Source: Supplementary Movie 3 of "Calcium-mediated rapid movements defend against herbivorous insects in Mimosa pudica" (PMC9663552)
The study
The authors made transgenic Mimosa pudica, the sensitive plant, expressing a calcium sensor. They touch or wound leaves, image calcium, record electrical signals, and ask how these relate to leaf movement and what the movement is for.

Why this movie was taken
It is the high-speed, close-up recording of a leaf without calcium-channel blocker, the counterpart of a movie of a La3+-treated leaf. A leaflet was wounded with scissors; the wound site is not marked, and whether 0.00 sec is the moment of wounding is not stated. The cells express GCaMP6f, which fluoresces more when cytosolic calcium rises. Single panel, wide-field fluorescence, shown in false colour (apparently black and purple for low signal, through red and yellow, to white for high). The paper calls the motor organ at the base of each leaflet the tertiary pulvinus, and the axis carrying the leaflets the rachilla. The printed clock runs from 0.00 to 3.01 sec over 62 frames, about 0.05 s apart. No scale bar is visible in the two frames seen.

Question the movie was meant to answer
After a leaflet is wounded, does calcium change, where and when, and how does any change relate in time to any movement of the leaflets?

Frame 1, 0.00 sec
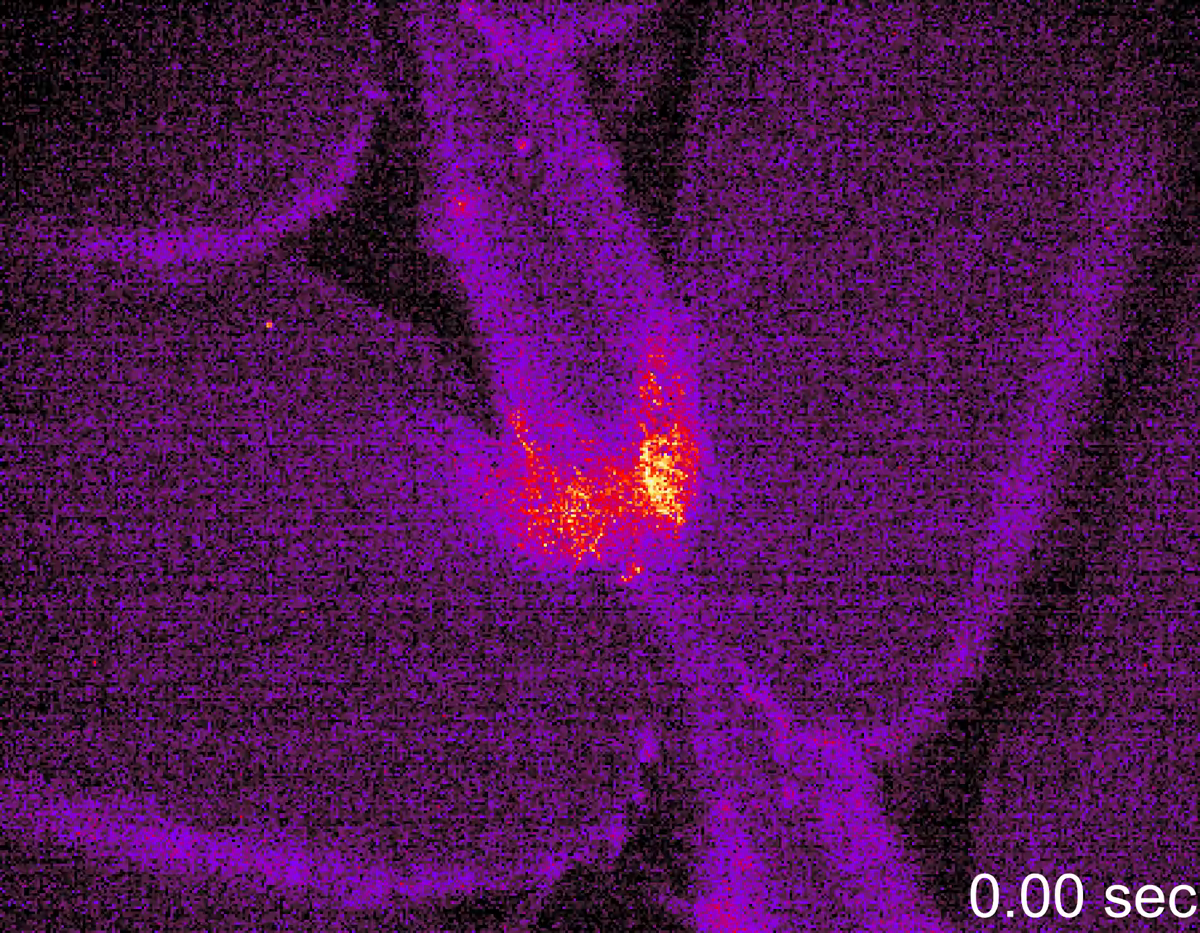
In this *Mimosa pudica* leaf, paired leaflets attach to the rachilla through tertiary pulvini, small joints whose motor cells hold the blades open by turgor. In earlier work on *Mimosa*, wounding launches electrical signals that travel to distant pulvini; motor cells on one side of a pulvinus then lose ions and water and the joint bends (PMC7284940). Here that would swing each leaflet up and closed. Calcium is a candidate link between signal and ion release, probably through Ca2+-activated channels. GCaMP6f reports cytosolic calcium, so filming at 0.05 s intervals can test whether it rises in a pulvinus before that leaflet moves. No blocker is present, so calcium entry should be intact.

The leaflets are still spread on either side of the rachilla, so these pulvini have not folded. One pulvinar pair is in view: GCaMP6f is brighter at both leaflet bases and across the rachilla between them than in the blades or the rachilla on either side. This need not mean that a signal has arrived, because in the paper's whole-pinna movie every pulvinus glows like this before its leaflets respond. Pulvinar cells probably have higher resting calcium, more sensor, or simply more layers of cells. Neighbouring pulvini lie out of view or beneath overlapping blades. If calcium is signalling here, the glow should rise sharply before these two leaflets move.

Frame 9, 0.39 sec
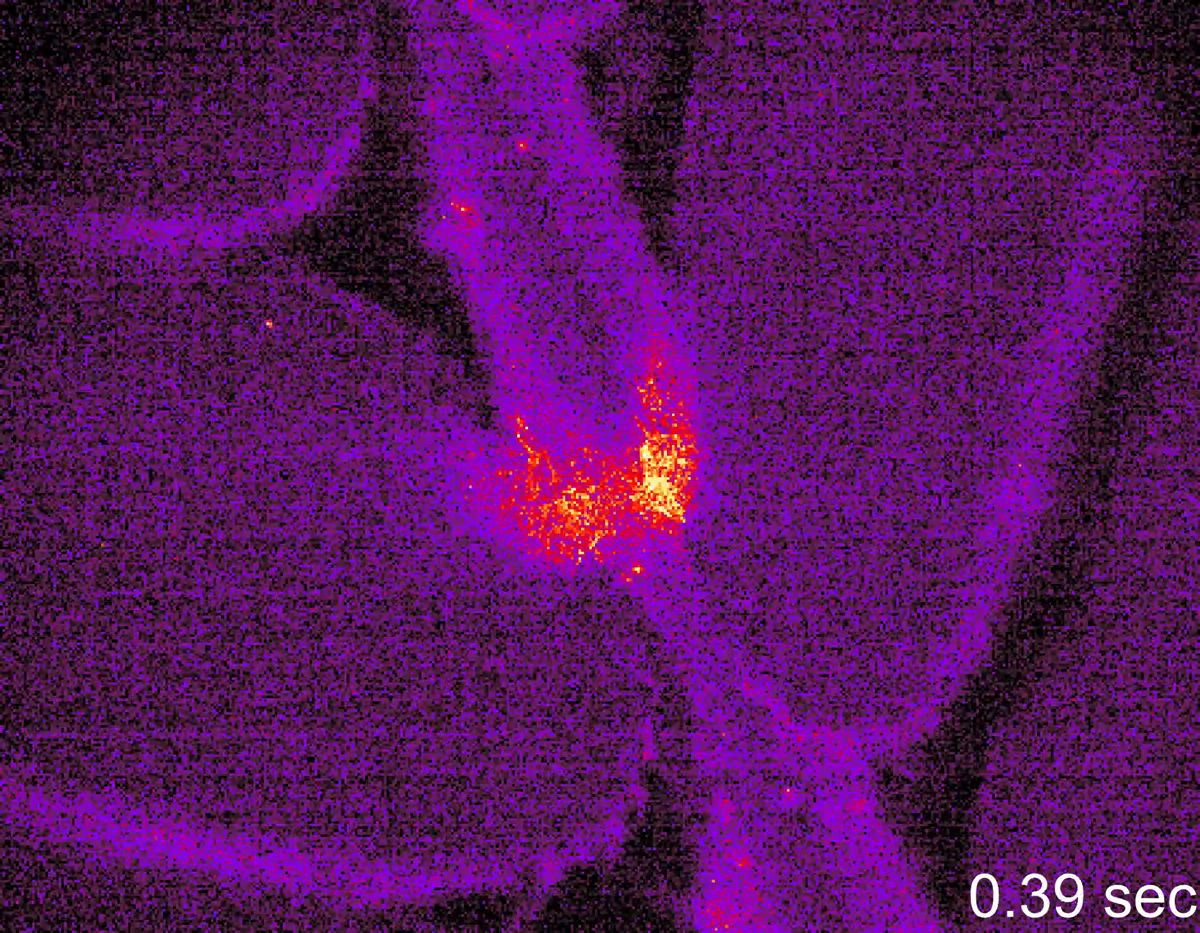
The pulvinar pair in view is still at rest: its GCaMP6f signal has stayed level since the start, strongest at the same leaflet base, and its two blades have not folded. GCaMP6f can report a rise within tens to hundreds of milliseconds, so a steep rise or a fast spread here should have shown. A steady patch fits resting signal in a pulvinus that no wound signal has yet reached.

Closure may be starting next door. The leaflet on the tipward side held still until about 0.33 sec, and in the latest frame its lower margin draws back slightly, beginning to widen the gap beside the rachilla. Its pulvinus lies out of view, so its calcium cannot be checked. The *Mimosa* leaflets known from other recordings fold toward the tip of the pinna, and this margin moves that way. If the motion continues, the signal is already at the tipward neighbour and should reach this pair next.

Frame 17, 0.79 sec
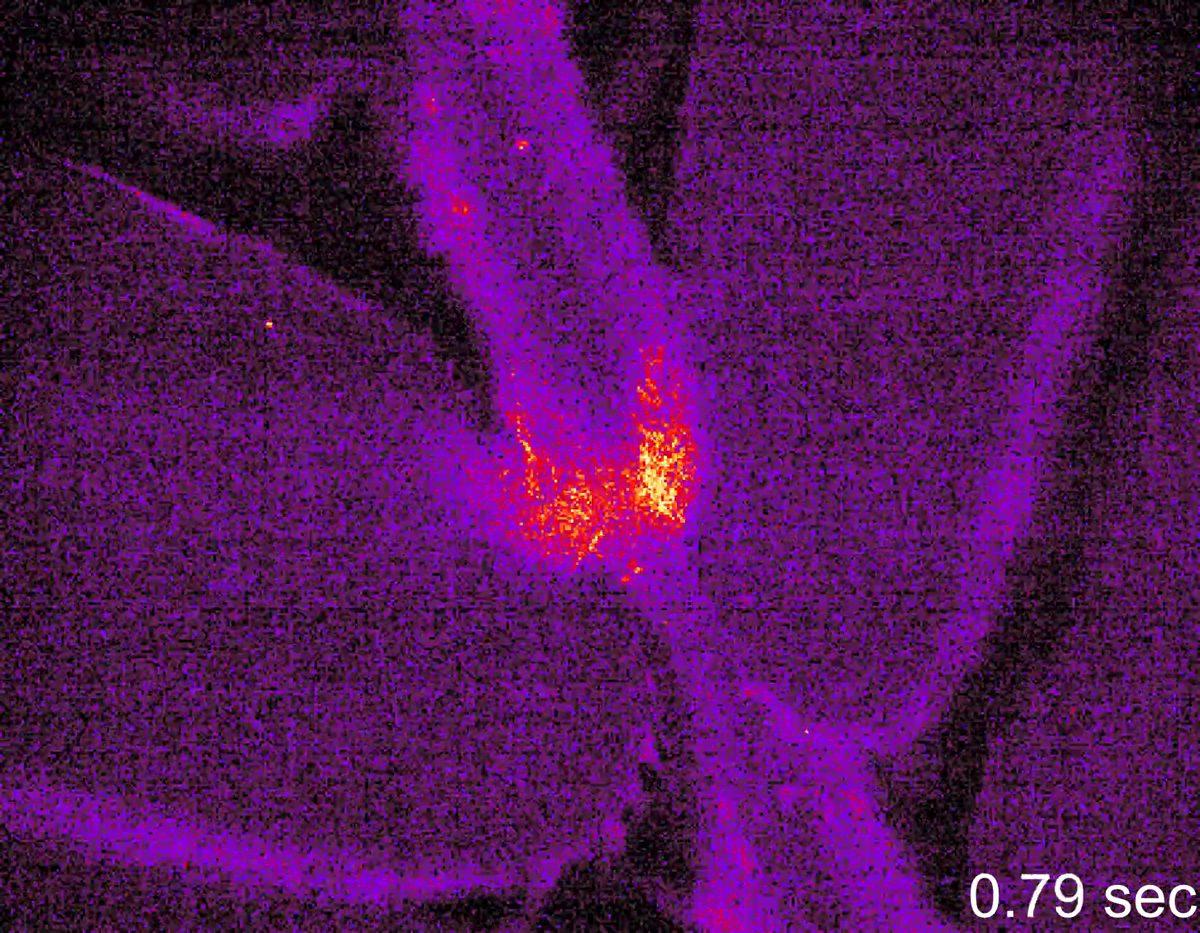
The tipward leaflet is now closing while this pair's calcium stays at its resting level. Its margin has drawn steadily back since about 0.39 sec, uncovering the edge of the blade beside it and widening the gap between them. The lobe of the opposite tipward leaflet retreats as well, so that pair is probably folding together. Their motor cells, out of view, have probably already lost ions and water.

The blades of the pair in view keep their bases in place. One holds its edge still; the outer margin of the other creeps inward from the time the tipward leaflets start. Because nothing moves at its base, this creep is more likely contact or release by the overlapping tipward leaflet than bending at its own pulvinus.

A moving tipward pair beside a resting one suggests a signal travelling along the rachilla toward the leaf base, with this pulvinar pair next in line. The unchanged GCaMP6f shows that closure of a neighbour does not by itself raise calcium here.

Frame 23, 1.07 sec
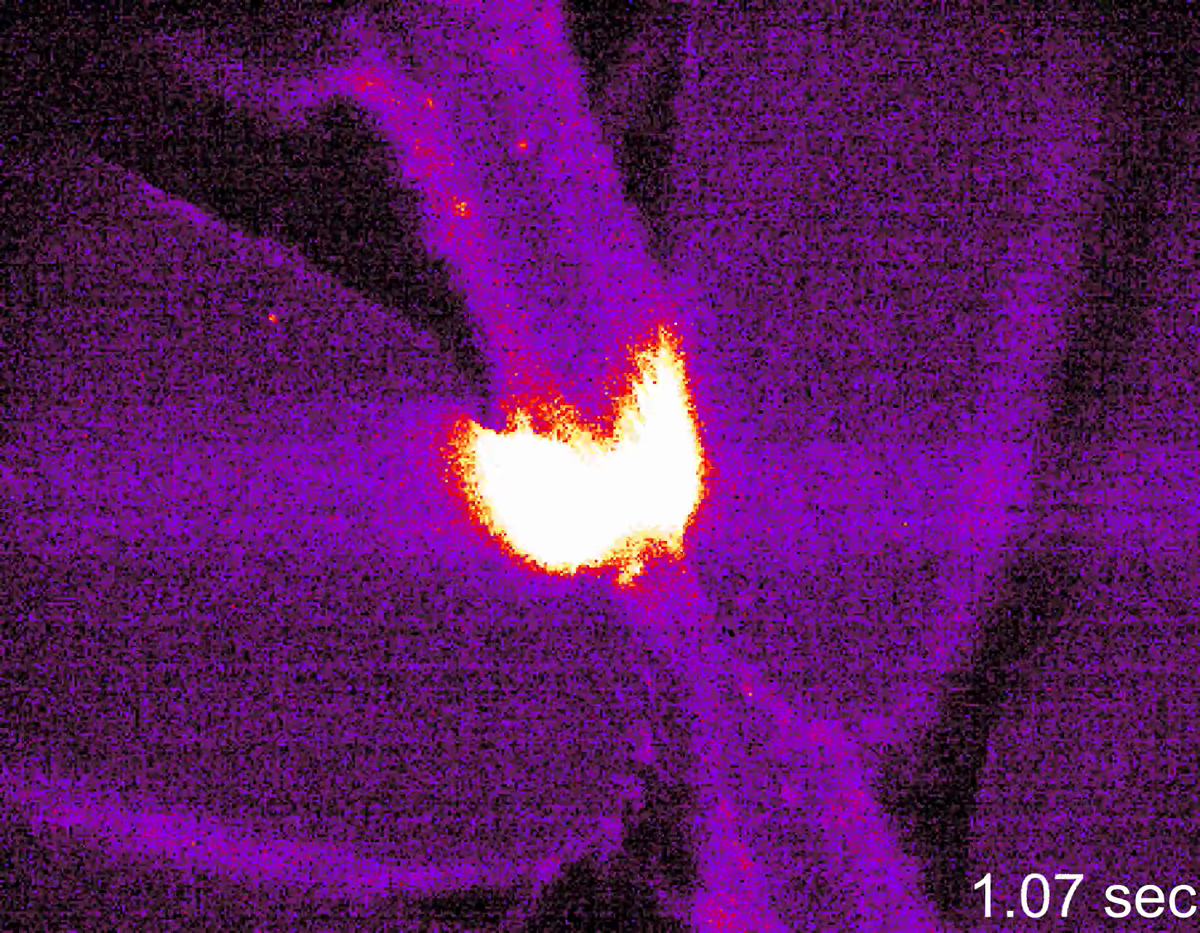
Both pulvini in view now fire a calcium surge, and their leaflets begin to close just after it. GCaMP6f stayed flat until 0.96 sec, then jumped to display saturation by 1.01 sec at the brighter leaflet base and across the rachilla; by 1.07 sec it fills the opposite base too. The blades do not swing as calcium jumps, then both shift by 1.07 sec: one narrows as its margins converge, and its partner's outer margin swings inward. Calcium therefore leads visible movement here by roughly one frame.

The surge fills much the same region that glowed before it, so that glow marked the pulvini at rest. An onset this abrupt suggests an arriving electrical signal opens Ca2+ channels, and calcium then probably promotes ion and water loss from motor cells. This pair starts to close about 0.65 s after the tipward leaflet, supporting arrival pair by pair from the tip side. The rachilla between pairs brightens only slightly, no more than glare from the saturated pulvini could give, so a calcium wave along it is neither shown nor excluded. Timing alone does not prove calcium drives closure.

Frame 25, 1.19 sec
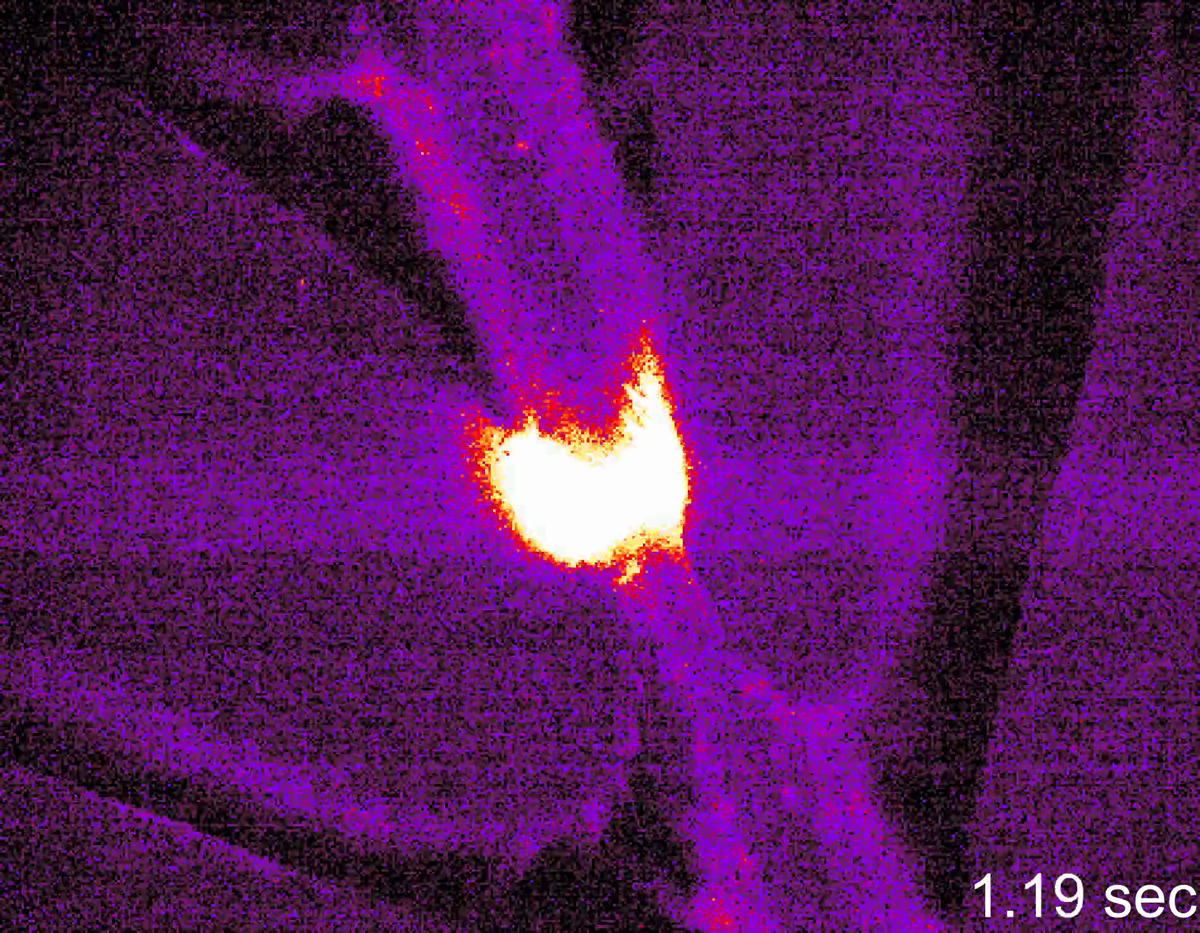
Both pulvini in view are now turning the calcium surge into movement. GCaMP6f stays saturated at both leaflet bases and across the rachilla, while the blades swing steadily from frame to frame. The outer margin of each blade sweeps toward the rachilla and toward the leaf tip, opening gaps beside the basal neighbours, whose exposed edges stay still. This fits motor cells on one side of each pulvinus continuing to lose ions and water, so that the blades fold obliquely, though the cells' volume change is not visible here.

The saturated region has lost about a quarter of its area since 1.07 sec, narrowing across the rachilla, probably because the bases tilt and draw together as they fold. A fall in calcium at its margins is also possible, and saturation hides any decline inside. The glow across the blades looks like scatter or camera bleed, not blade calcium. The large calcium response stays confined to the motor region that is folding.

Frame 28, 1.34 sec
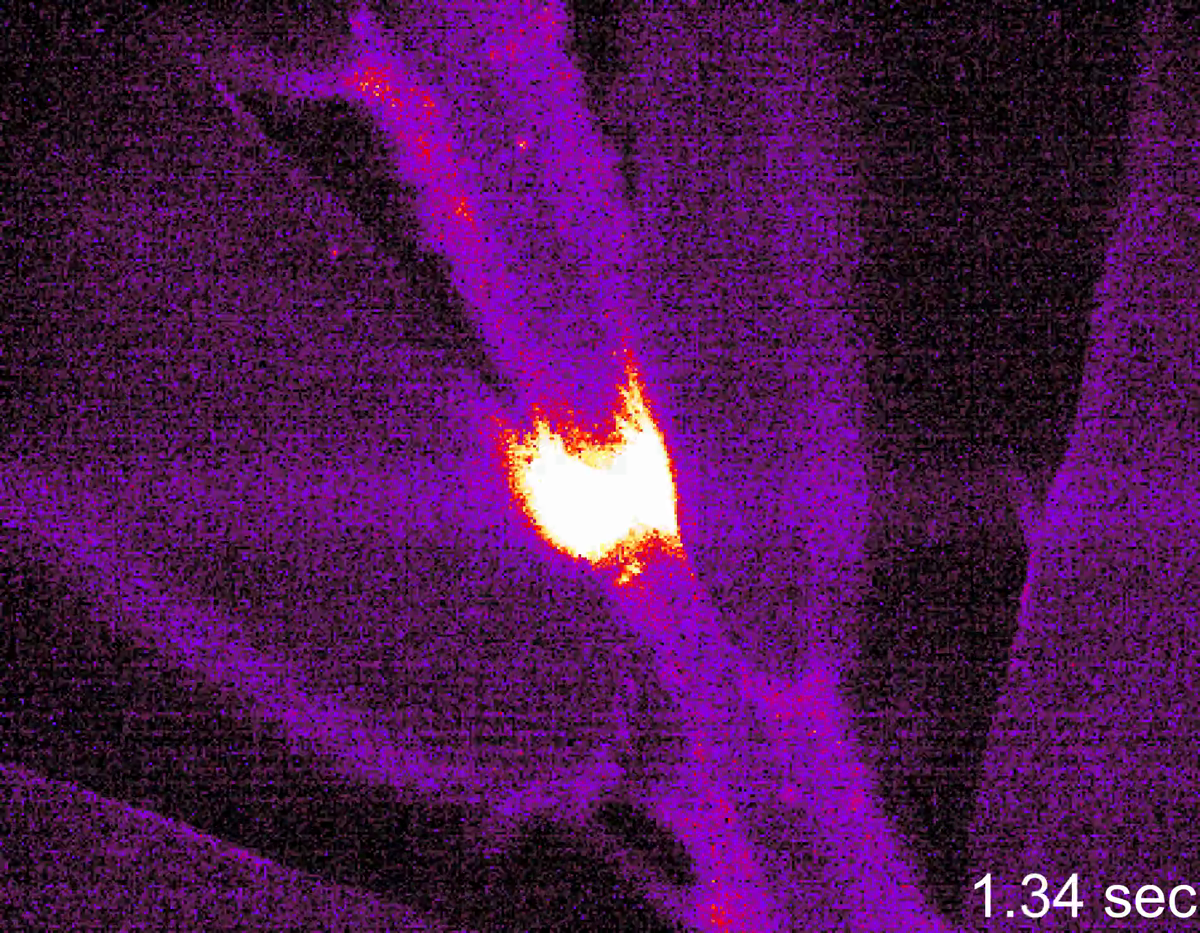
Both pulvini keep folding this pair's leaflets while their calcium remains high, so movement now continues well after the abrupt GCaMP6f rise. One blade narrows further as its outer margin converges on the rachilla. Its partner swings steadily toward the leaf tip, a surface speck and the trailing margin moving together, which widens the gap to its basal neighbour. This sustained motion fits ongoing water loss from motor cells on one side of each pulvinus, probably with elastic recoil of the opposite side helping.

The saturated zone, now about half its largest area, contracts across the rachilla and along its tipward edge, and the scattered glow over the blades weakens. Less light is therefore reaching the camera from this motor region. Calcium may be starting to fall at its margins, but tilting bases that hide tissue would look similar, and saturation masks the core. The rachilla on the basal side brightens modestly where the blades' basal lobes turn over it. That is probably overlapping tissue, and no surge like the pulvinar one appears there.

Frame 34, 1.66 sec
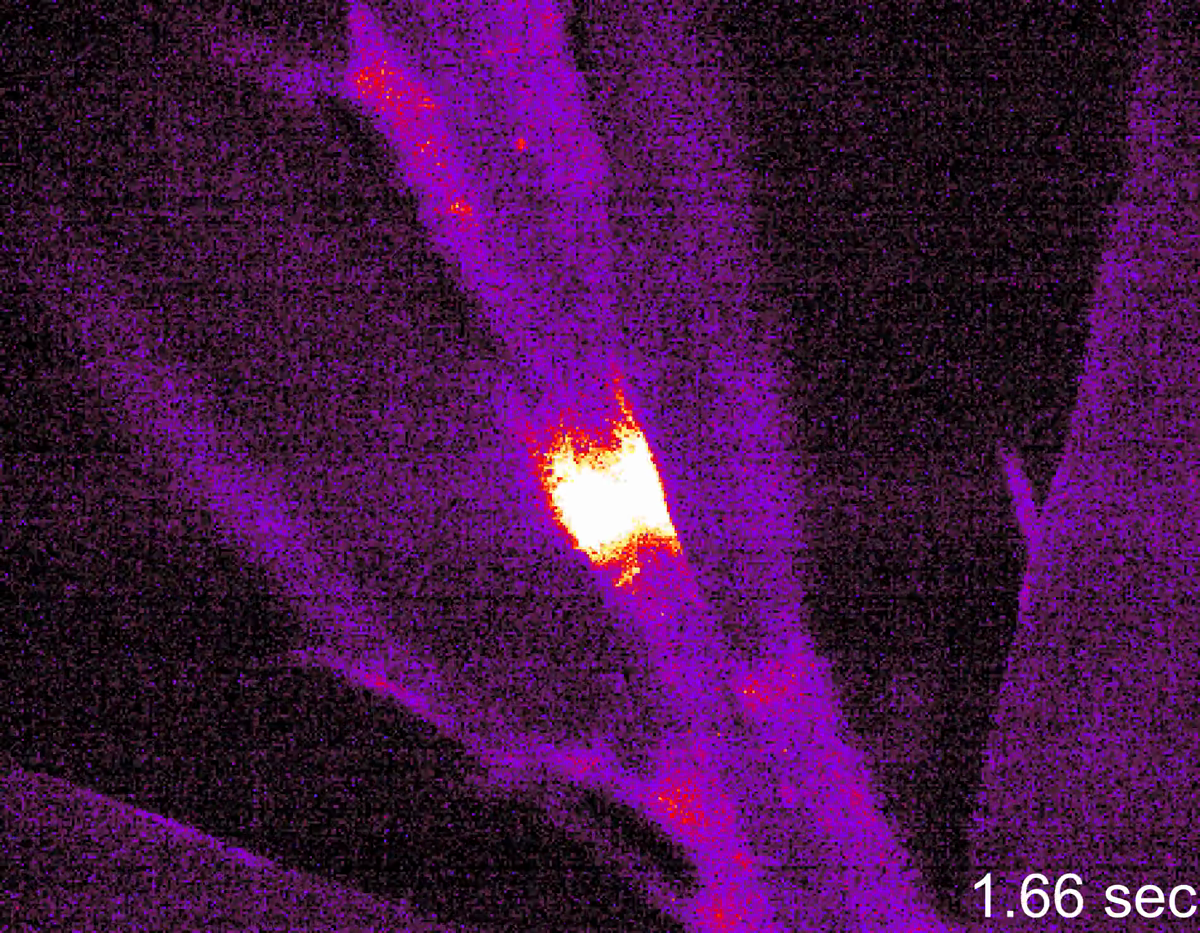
Both pulvini in view are carrying closure further while their calcium stays high. One blade's outer margin draws in toward the rachilla, with the later steps becoming smaller. Its partner keeps sweeping tipward and now covers the gap beside the tipward leaflet's base. Both blades thus lay themselves over the pair that closed before them, the overlapping fold expected when closure runs from tip to base.

The saturated GCaMP6f zone is down to about a third of its largest area. It shrinks mostly on the sweeping blade's side and on its tipward side, while its basal boundary holds. That lopsided retreat fits the tilting base hiding motor tissue, though early calcium removal could add to it; the core is still too bright to judge. Bristle-like edges and small patches along the rachilla stand out more as the blades clear them or turn edge-on over them, so this is probably uncovering and overlap, not new calcium. The basal neighbours still hold their blades open 0.65 s after the surge here, so the signal has probably not yet reached their pulvini, which lie out of view.

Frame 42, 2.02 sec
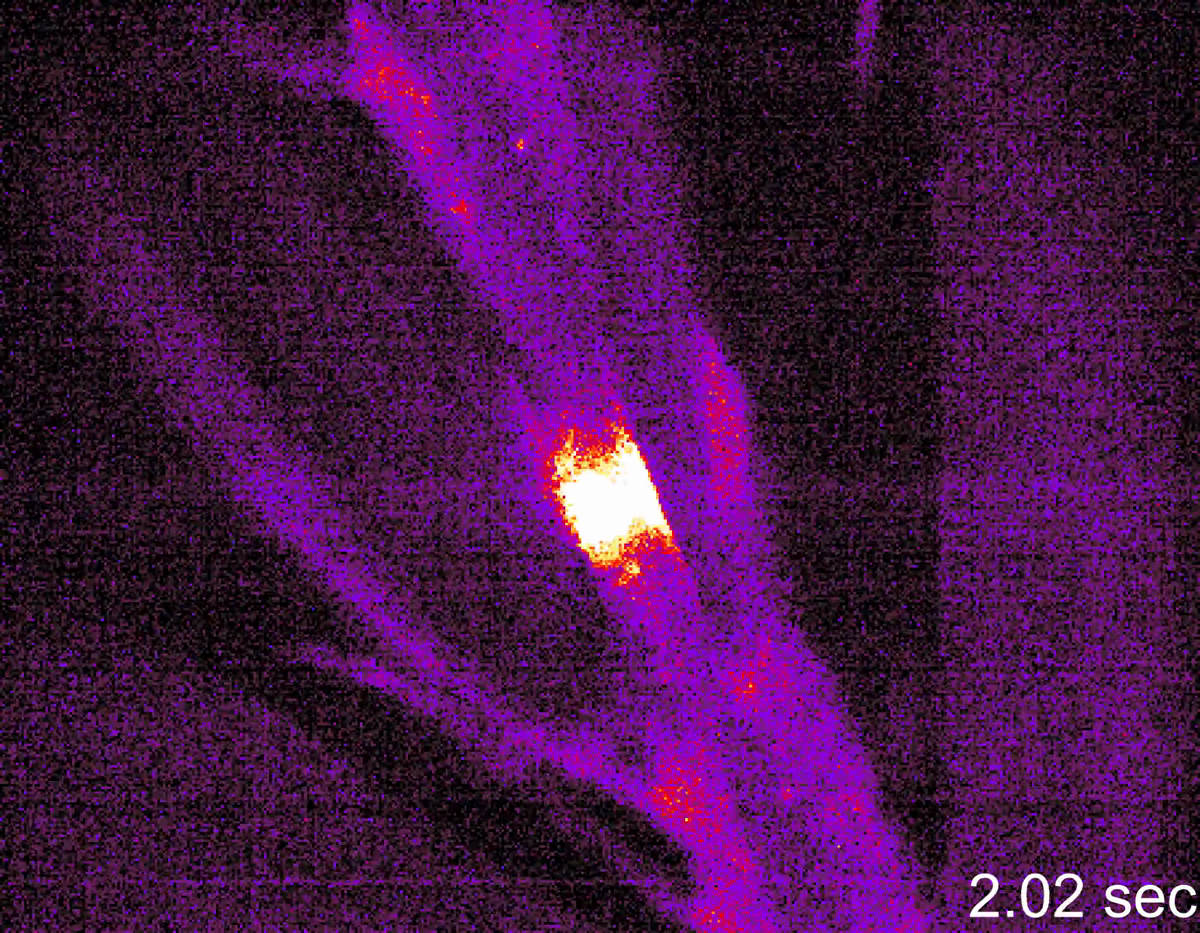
Another pair of leaflets has now begun to close, about 0.8 s after the pair in view. The two blades across the widened gaps, one on each side of the rachilla, hold still until 1.83 sec. By 1.89 sec both margins sweep toward the rachilla and keep going, carrying a marginal bristle along. That shared onset suggests one signal reaching paired pulvini, which lie out of view, so their calcium cannot be checked.

These blades attach on the basal side. The tipward pair, this pair and now the basal pair have closed in that order, at intervals of about 0.65 and 0.8 s, so the signal is most simply read as travelling from tip to base and recruiting both sides at each step.

At the visible pair, both pulvini continue folding with GCaMP6f still saturated; its edges retreat slightly, probably mainly by tilting. Signal rises gradually along one folding blade's edge, probably as tissue turns edge-on, although a modest calcium rise remains possible.

